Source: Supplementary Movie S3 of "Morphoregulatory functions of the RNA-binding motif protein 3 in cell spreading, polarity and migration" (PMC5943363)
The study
The authors lower or raise the level of RBM3, a cold-inducible RNA-binding protein, in cultured cells and examine cell shape and movement. In this part they use the B104 neuroblastoma cell line.

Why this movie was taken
It belongs to the live-imaging set comparing control, knockdown and overexpressing cells. From how the text cites it, this is the knockdown condition: cells transfected with EGFP plus an siRNA against RBM3, then replated 48 h later onto fibronectin-coated (5 µg/ml) glass and kept at 35-37 °C, 5% CO2 on a confocal microscope. The file's own caption does not state the condition. Green should be EGFP in transfected cells. Coloured lines are cell paths from Imaris tracking software; for the matching figure, path colour runs from white (start) to red (end). Grey spheres are probably the software's markers for tracked cells, and the meaning of purple or blue segments is not given. Images were acquired every 5 min, but whether each movie frame is one acquisition is not stated. No clock or scale bar is visible. Part of the field is blank in the last frame; the reason is not given.

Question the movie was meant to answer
How do individual cells in this condition move and what shapes do they take over time?

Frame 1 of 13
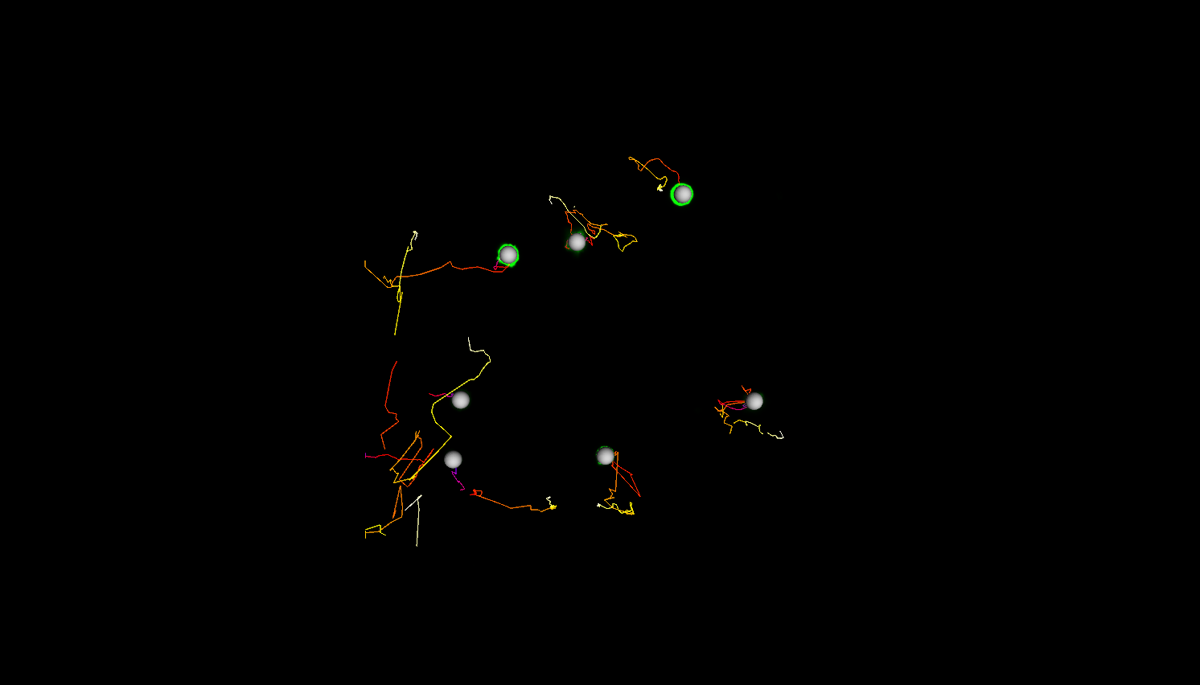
These are B104 neuroblastoma cells on fibronectin, which integrins grip to link the substrate to the actin cytoskeleton. In mesenchymal migration generally, Rac- and Cdc42-driven actin assembly pushes out a protrusion on one side, new adhesions anchor it, and RhoA/Rho-kinase-driven myosin contraction pulls the rear along, so steady travel needs a stable front and back. RBM3 binds mRNAs and promotes protein synthesis in other systems (PMC5400660); lowering it may disturb the proteins that keep this polarity. The movie, probably the knockdown condition, asks whether EGFP-labelled cells still extend protrusions and travel directionally.

At this moment none of the seven marked cells has a clear front. EGFP forms compact, nearly circular rims around the two brightest, without long processes, suggesting little spreading, perhaps because replating was recent. The other five show only faint rims, partly because the marker spheres cover them; an unmarked movie of the same field (Supplementary Movie S4) shows that all seven are compact, with length only 1.0-1.2 times width. The brightest differ from the rest in EGFP level more than in shape.

The paths are already drawn in full, so they forecast movement rather than show it: some are long, while others fold back over a small area, as expected when polarity does not persist. Several cells sit at the purple-red end of their paths, hinting that this end marks the start, opposite to the matching figure's scale.

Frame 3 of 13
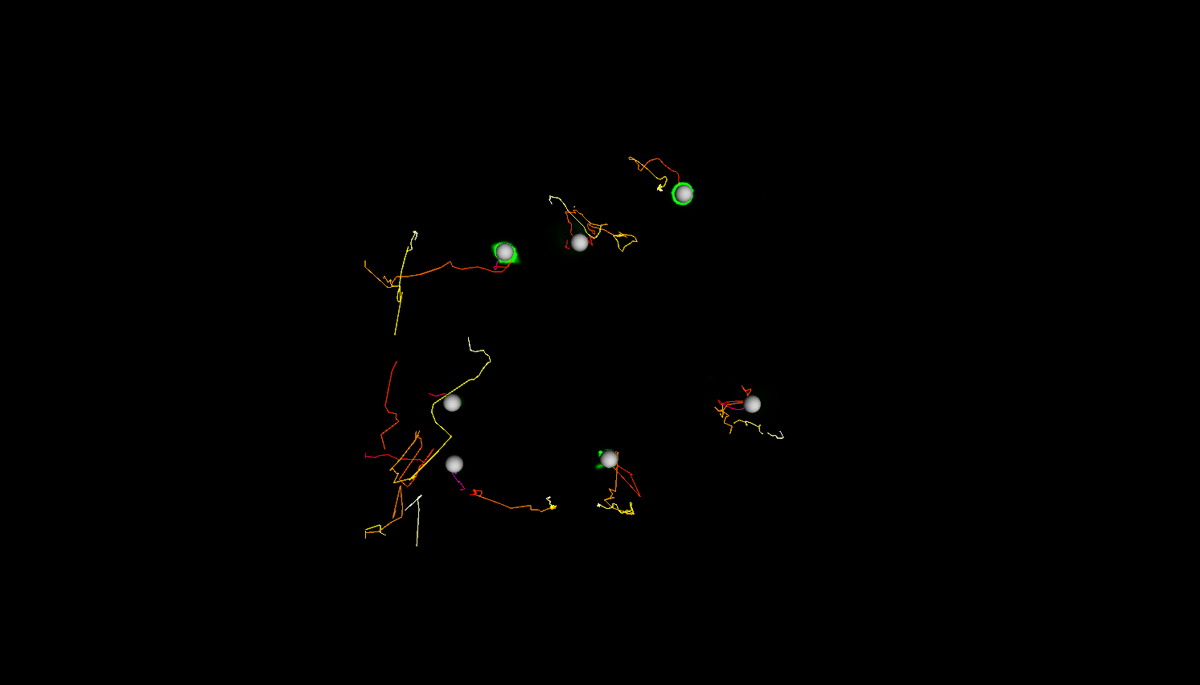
Two cells begin to flatten while two others break their round symmetry, so spreading on fibronectin is not synchronous. The central cell loses its compact, bright EGFP body within one frame and becomes a broad, dim disc, its footprint growing about 1.8-fold by the end of the interval. A dark round nucleus appears inside it, as expected when cytoplasm thins over the substrate. The far-right cell also dims and widens, by nearly half. Their faintness therefore probably reflects thin cytoplasm as well as EGFP level.

In the bright cell left of the central one, EGFP-filled cytoplasm bulges first on one side, then on nearly opposite sides, while the cell shifts less than a body width. Actin-driven protrusions at both ends would pull against each other, which probably limits net travel. The lower cell puts out two short, blunt lobes only at the end of the interval, on the side away from its small displacement; they could be competing protrusions, blebs or rear remnants, since EGFP does not show actin or adhesions.

The bright cell at the upper edge stays round and nearly still. The still-rounded dim cell at middle left travels furthest, about half a marker width, almost all in the first frame.

Cells advance onto the segments beside them, supporting that end as early; they have moved too little to uncover the line behind.

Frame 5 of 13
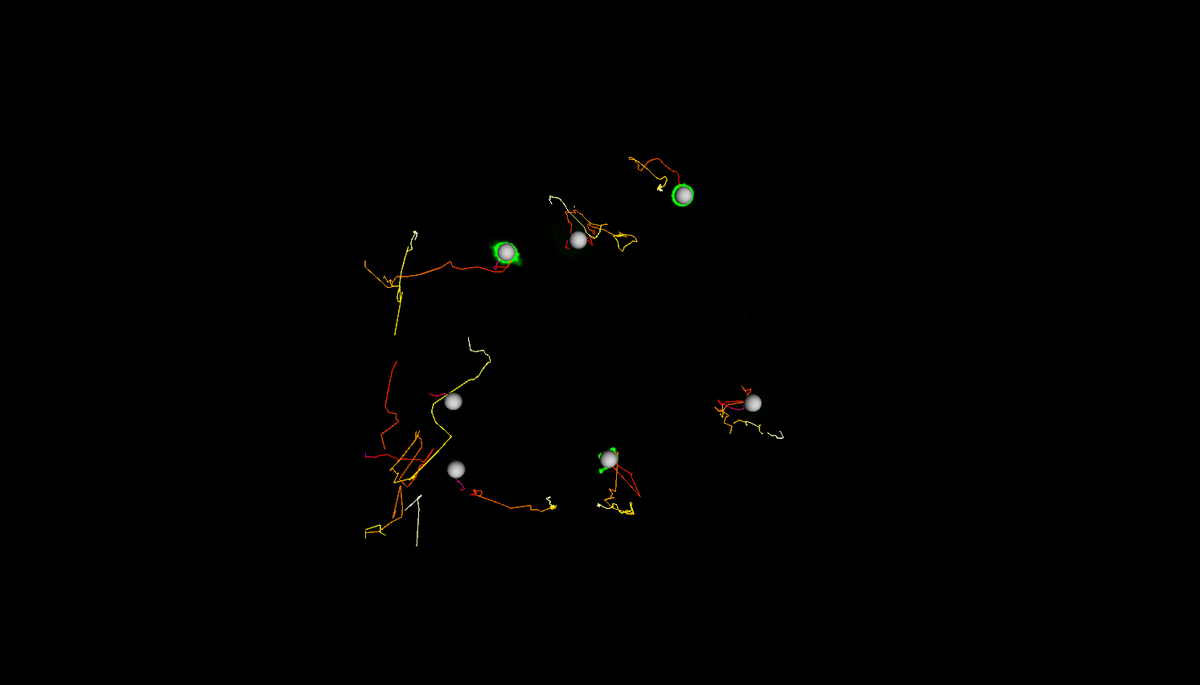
The lower lobed cell is remodelling its edge without travelling. Its two lobes on one side shorten or dim as a new one swells on the opposite side, and then lobes stand out at three places, one a short stalk with a knobbed tip, while the marker stays put. Lobes arising around the cell make the rear-remnant idea less likely. They could be actin-driven protrusions that fail to gain lasting adhesion, or pressure-driven blebs from a contractile cortex; EGFP fills both, and sampling may be too slow to separate them.

The bright cell left of the central one instead keeps faint pointed extensions at opposite ends, so it is probably spreading along an axis without choosing a front. The central cell finishes most of its flattening, reaching about 2.3 times its first footprint around a visible nucleus, with edges extended on all sides and almost no travel: spreading without polarity. The upper-edge cell stays round.

The lower-left dim cell moves steadily along its path, about a third of a marker width. It elongates in that direction by frame 4 and partly shortens again by frame 5, so here a protrusion and travel do point the same way. A little of the path's first stretch is uncovered behind it, so lines are not drawn only ahead.

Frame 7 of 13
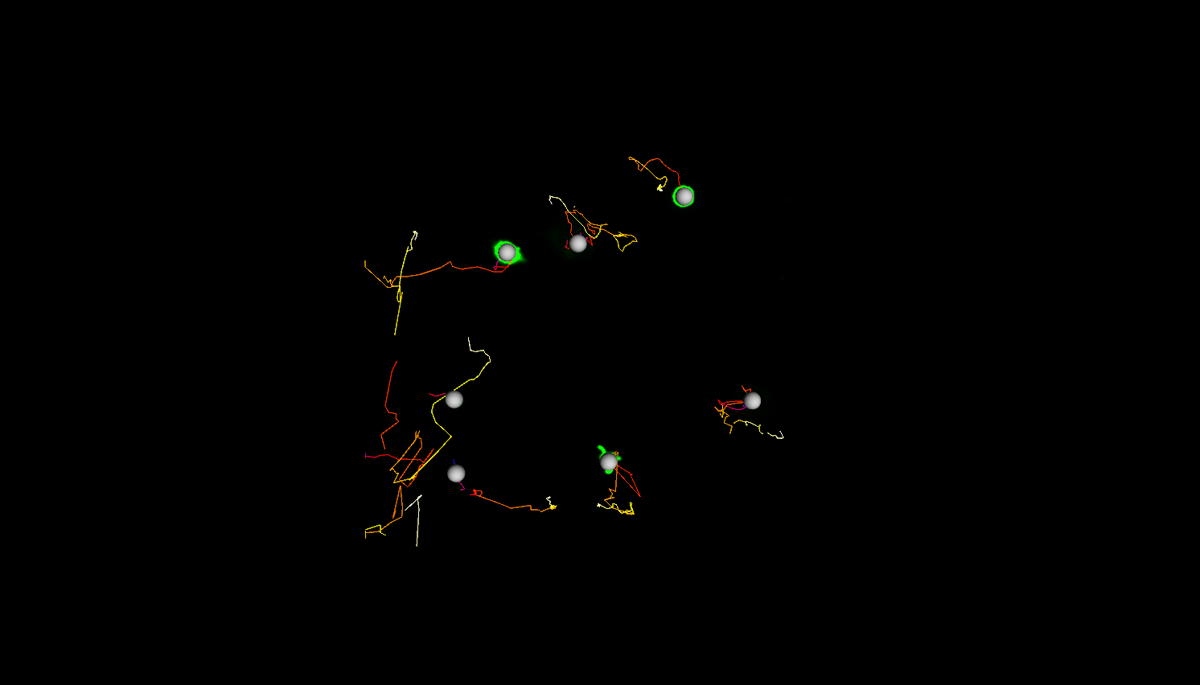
The lower lobed cell dismantles one set of protrusions and builds another within two frames, so none holds long enough to become a front. Its knobbed stalk and larger lobes first shrink to small, rounded bumps around the edge, then a curved finger, a round knob and a short side lobe emerge at other positions. The cell body hardly shifts. This turnover fits weak or short-lived adhesion to fibronectin. The rounded bumps favour cortical blebbing, while the finger looks more like an actin-supported extension; both may be at work.

The bright cell left of the central one barely moves, but its EGFP-filled margin thickens and the faint point on one side is lost into a smoother edge, leaving a broader wedge opposite. This may be the beginning of asymmetry, though one end has not yet pulled the cell along.

The lower-left dim cell advances about a quarter of a marker width and stretches a faint process ahead of it along its path, becoming about twice as long as wide; it is the clearest front-like extension so far. The central cell stays flat and in place, its marker shifting only within the cell. The far-right cell is now also a broad, thin disc, and the upper-edge cell remains round. Whether reduced RBM3 causes this behaviour needs the control cells.

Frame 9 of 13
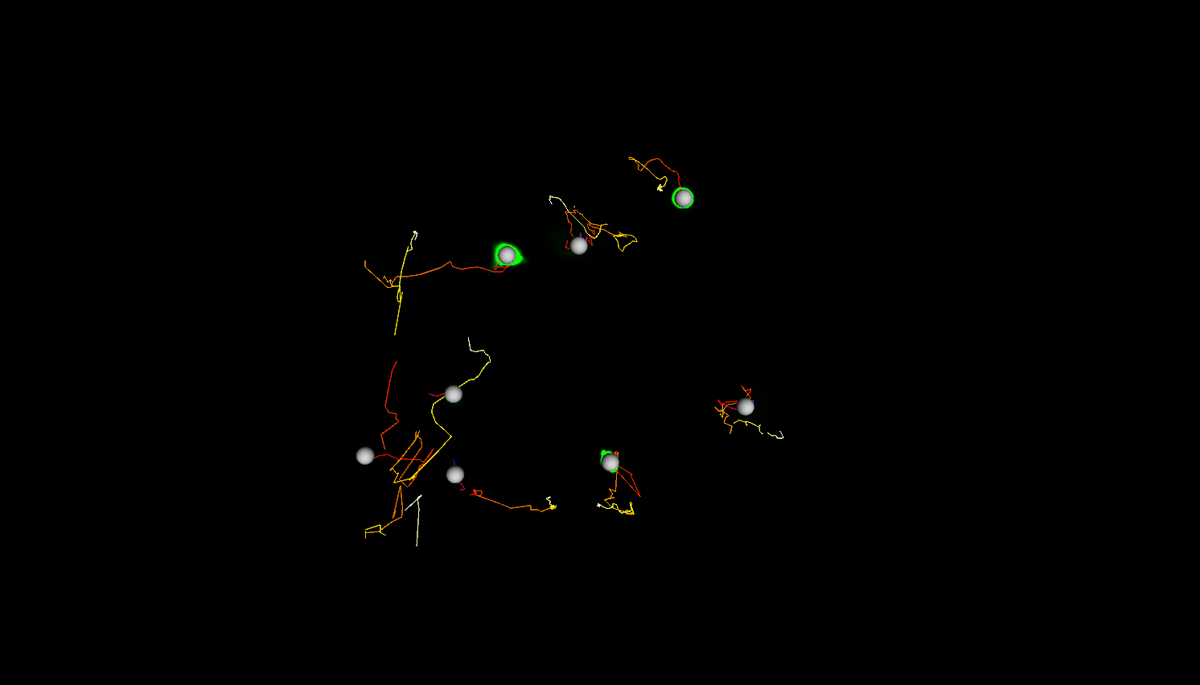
The bright cell left of the central one sends out a new, thin point late in this interval, while keeping its old taper. Its ragged margin first smooths into a short spindle; by frame 9 the tapered side is still there and a faint process leaves the opposite lower flank, on the side where its path begins. The body shifts only about a fifth of a marker width. The taper is probably anchored but not generating productive traction, and may be a future rear, with the new process a candidate front.

The lower lobed cell still turns over protrusions: its finger disappears, a broad lobe swells on the opposite side, then shrinks as lobes regrow near the finger's old site. Fast swelling and collapse with almost no travel favours blebbing for that lobe, though cortex and actin are unseen.

The far-right cell's marker jumps half a marker width, but the cell as a whole moves only about half that: its EGFP-filled cytoplasm gathers on one side of the nucleus, probably an early loss of its disc shape. The lower-left cell's body almost stalls while its leading process lengthens, to about three times as long as wide, so protrusion outruns body movement. Another cell enters at the left edge, a thin sliver of EGFP at frame 8 and tracked at frame 9.

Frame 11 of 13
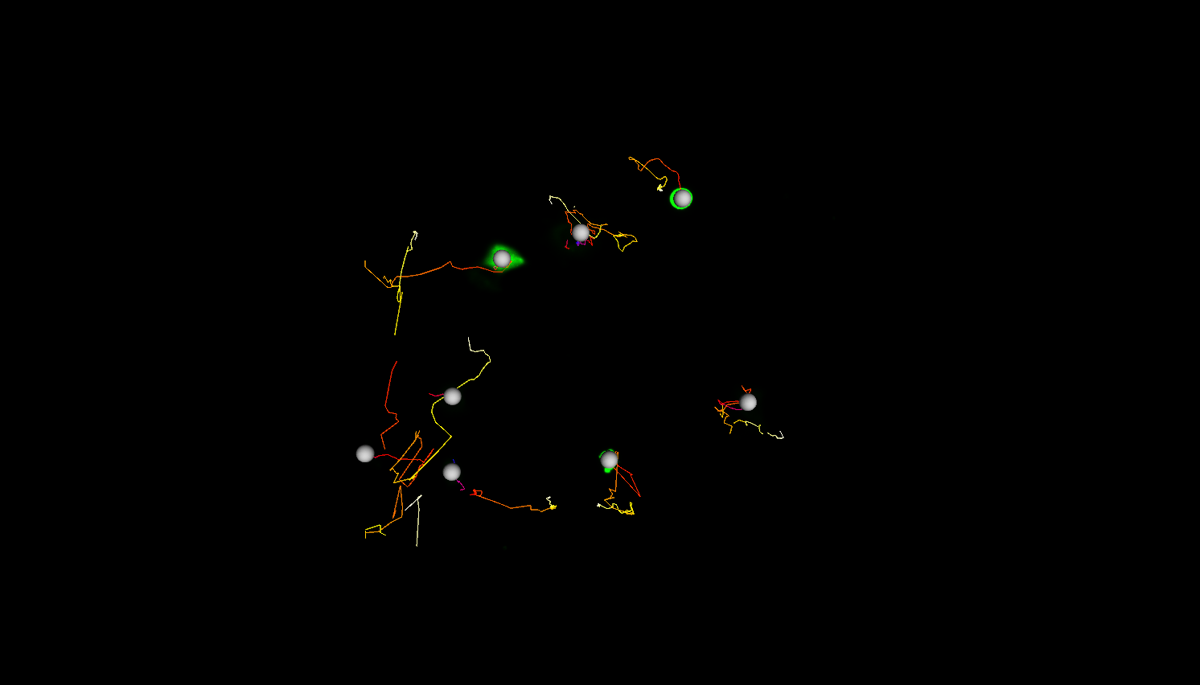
The bright cell left of the central one spreads a thin lamella on the side opposite its taper and begins to move toward it. The fine process of frame 9 opens by frame 10 into a faint, broad fan joined to the cell by a neck, and the fan extends further by frame 11; its continuity with the body favours a lamella over a separate dim cell. The cell's footprint grows by about two thirds as its compact EGFP rim becomes dimmer and broader, fitting cytoplasm thinning into a flatter shape. The body shifts about a third of a marker width while the taper stays in place, which favours a rear still gripping fibronectin. The upper-edge cell stays sharp and round, so a general focus change is unlikely.

The central cell's marker moves about three quarters of its width, but its faint outline hardly shifts and its nucleus moves only about a quarter as much as a marker is wide. Most of this apparent burst is the tracking point sliding within a flat cell.

The far-right cell gathers its EGFP into a bright band on one side, then lengthens to nearly twice as long as wide, changing from disc toward spindle. The lower-left cell withdraws its long process, and the middle-left cell finally flattens and dims. The lower lobed cell collapses its large lobe into small bumps, then keeps one rounded knob, with little travel.

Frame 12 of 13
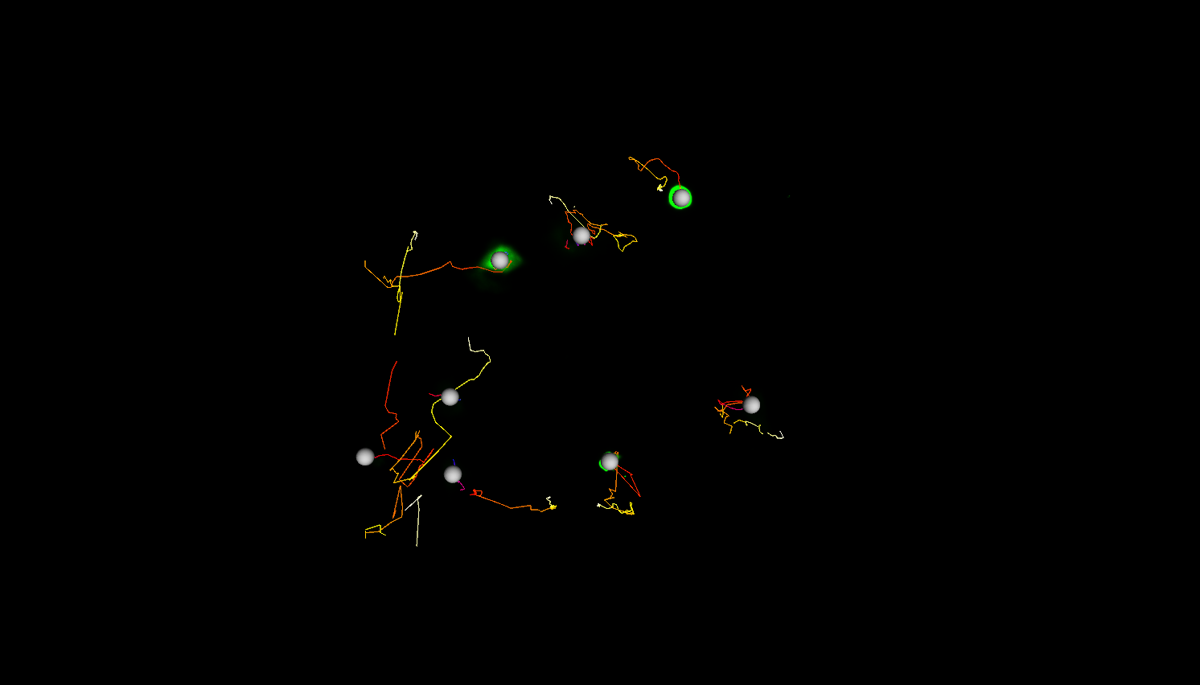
The upper-edge cell starts to spread. After eleven frames at nearly constant size and roundness, its EGFP rim thickens and bulges toward one side and its footprint grows by about a sixth in a single frame, so it seems to have been delayed rather than unable to spread.

The bright cell left of the central one continues to flatten toward its lamella. The faint fan stays joined to the body, and the flank on that side broadens into a shallow point facing the long stretch of path still ahead. The taper's EGFP-bright tip fades, as cytoplasm shifts away from it, but its outline draws in by less than a fifth of a marker width, so the rear has probably not let go. The body advances only about a seventh of a marker width, so traction remains weak.

The lower lobed cell loses its rounded knob within one frame, leaving a smooth crescent and a dim opposite patch, again bleb-like turnover without travel. The central cell's marker slips back while the cell itself stays in place, which confirms that its earlier burst was mostly not travel. The far-right cell shifts about a quarter of a marker width and is now a spindle about twice as long as wide.

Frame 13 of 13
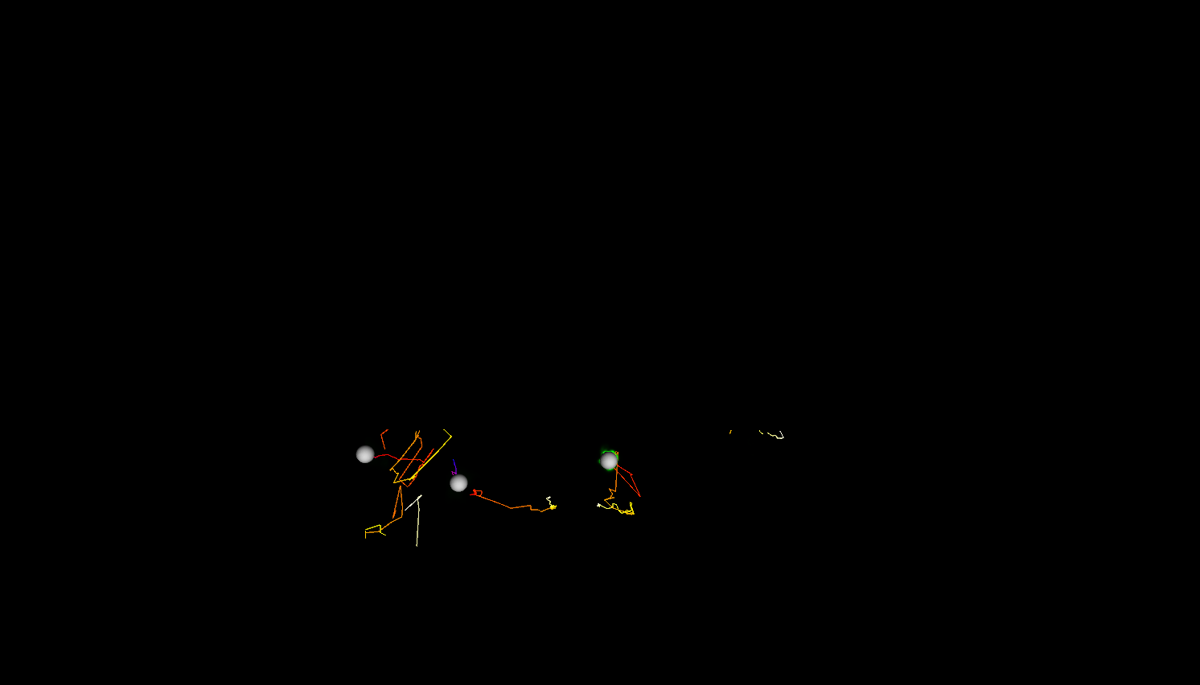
The lower-left dim cell resumes travel, while the lower lobed cell again rearranges its edge without moving. After nearly stalling, the lower-left cell advances over half a marker width in one frame along its recorded route, and its whole outline moves with the marker. Its motility machinerery therefore still works, but in bursts, perhaps because traction on fibronectin is renewed only intermittently. It has a broad, three-cornered shape rather than the long process it carried before.

The lobed cell's EGFP crescent and opposite patch give way to a thin, uneven rim around much of the body, and a new faint, rounded bump rises on the side facing the upper cells. This is another round of bleb-like turnover, though actin and adhesions remain unseen. The left-edge cell's marker is pinned because the field cuts the cell, but its visible cytoplasm grows by about half as it extends inward.

The upper cells have not died or left: a straight cut removes cells and paths together, probably an incomplete last frame. In the unmarked movie of the same field at this moment (Supplementary Movie S4) the bright cell still holds its taper and has a wide lamella opposite, and the upper-edge cell has become angular with thin lobes. Most paths still lie ahead, so these frames sample only early, uneven movement. Attributing it to reduced RBM3 needs the controls.

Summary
B104 cells crawl by gripping fibronectin through integrins, pushing out actin-driven protrusions and contracting the rear, so travel needs one lasting front. All cells began compact and round, and most then spread or rearranged their edges more than they travelled. An unmarked movie of the same field (Supplementary Movie S4) matches these frames and shows what the markers hide. The central cell flattened first, more than doubling its footprint by frame 5, followed by the far-right cell, which turned from a disc into a spindle by frame 12. The bright cell left of the central one had extensions at opposite ends by frame 5, kept one as a taper, and from frame 9 opened a thin lamella on the other side; its footprint roughly tripled by frame 12 while its body shifted about 0.6 marker widths from its start. The lower lobed cell repeatedly made and lost lobes from frames 3 to 13 with almost no net travel. The lower-left dim cell moved furthest, about 1.4 marker widths, in bursts. The upper-edge cell stayed round through frame 11 and began to spread at frame 12. If each frame is one 5-min acquisition, this spans about an hour, but that is unconfirmed. The matching movie has 76 frames, so these 13 cover only the early part.

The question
The movie answers this partly. The cells moved slowly and unevenly. The lower-left cell advanced behind a lengthening process, nearly stalled, withdrew the process, then moved on at frame 13. The central cell's apparent surge and reversal in frames 10-12 was mostly its marker sliding within a flat, nearly stationary cell, so short path steps overstate travel once cells have spread. Shapes ranged from round, to lobed with rapid turnover, to flat discs, a spindle and a cell with taper and lamella. Another field from the study (Supplementary Movies S1 and S2) also starts with round cells, but by frame 13 its detectable cells are typically about 2.6 times as long as wide, against 1.3 here. Its condition is not stated, each is one field with few cells, and the dimmest cells drop out of the measurement, so this is a hint at most. Reduced RBM3 cannot be identified as the cause.

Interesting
First, the lower lobed cell replaces lobes around its edge without spreading, while its neighbours flatten. This could mean high cortical contractility with weak adhesion, giving blebs instead of anchored protrusions; Walker carcinosarcoma cells switch to blebs on low-adhesion substrates (PMC3989058). I am confident of the turnover, less of blebbing. Faster imaging of membrane and F-actin, with myosin or Rho-kinase inhibition, would distinguish blebs from actin-driven protrusions.

Second, the bright cell's taper stays nearly fixed while a lamella opens on the opposite side (frames 9-12) and the body shifts toward it. An early adhesion site may become the rear, so polarity could begin with where the cell grips. The geometry is clear; the role of adhesion is a guess. Paxillin imaging and longer tracking would test this.

Third, spreading is strongly asynchronous: the central cell flattens at once, the middle-left cell at frames 10-11 and the upper-edge cell only at frame 12. Late cells may have adhered late, just left mitosis, or differ in siRNA dose. The timing is clear, the cause unknown. A chromatin marker, adhesion imaging and RBM3 staining of the same tracked cells could separate these.

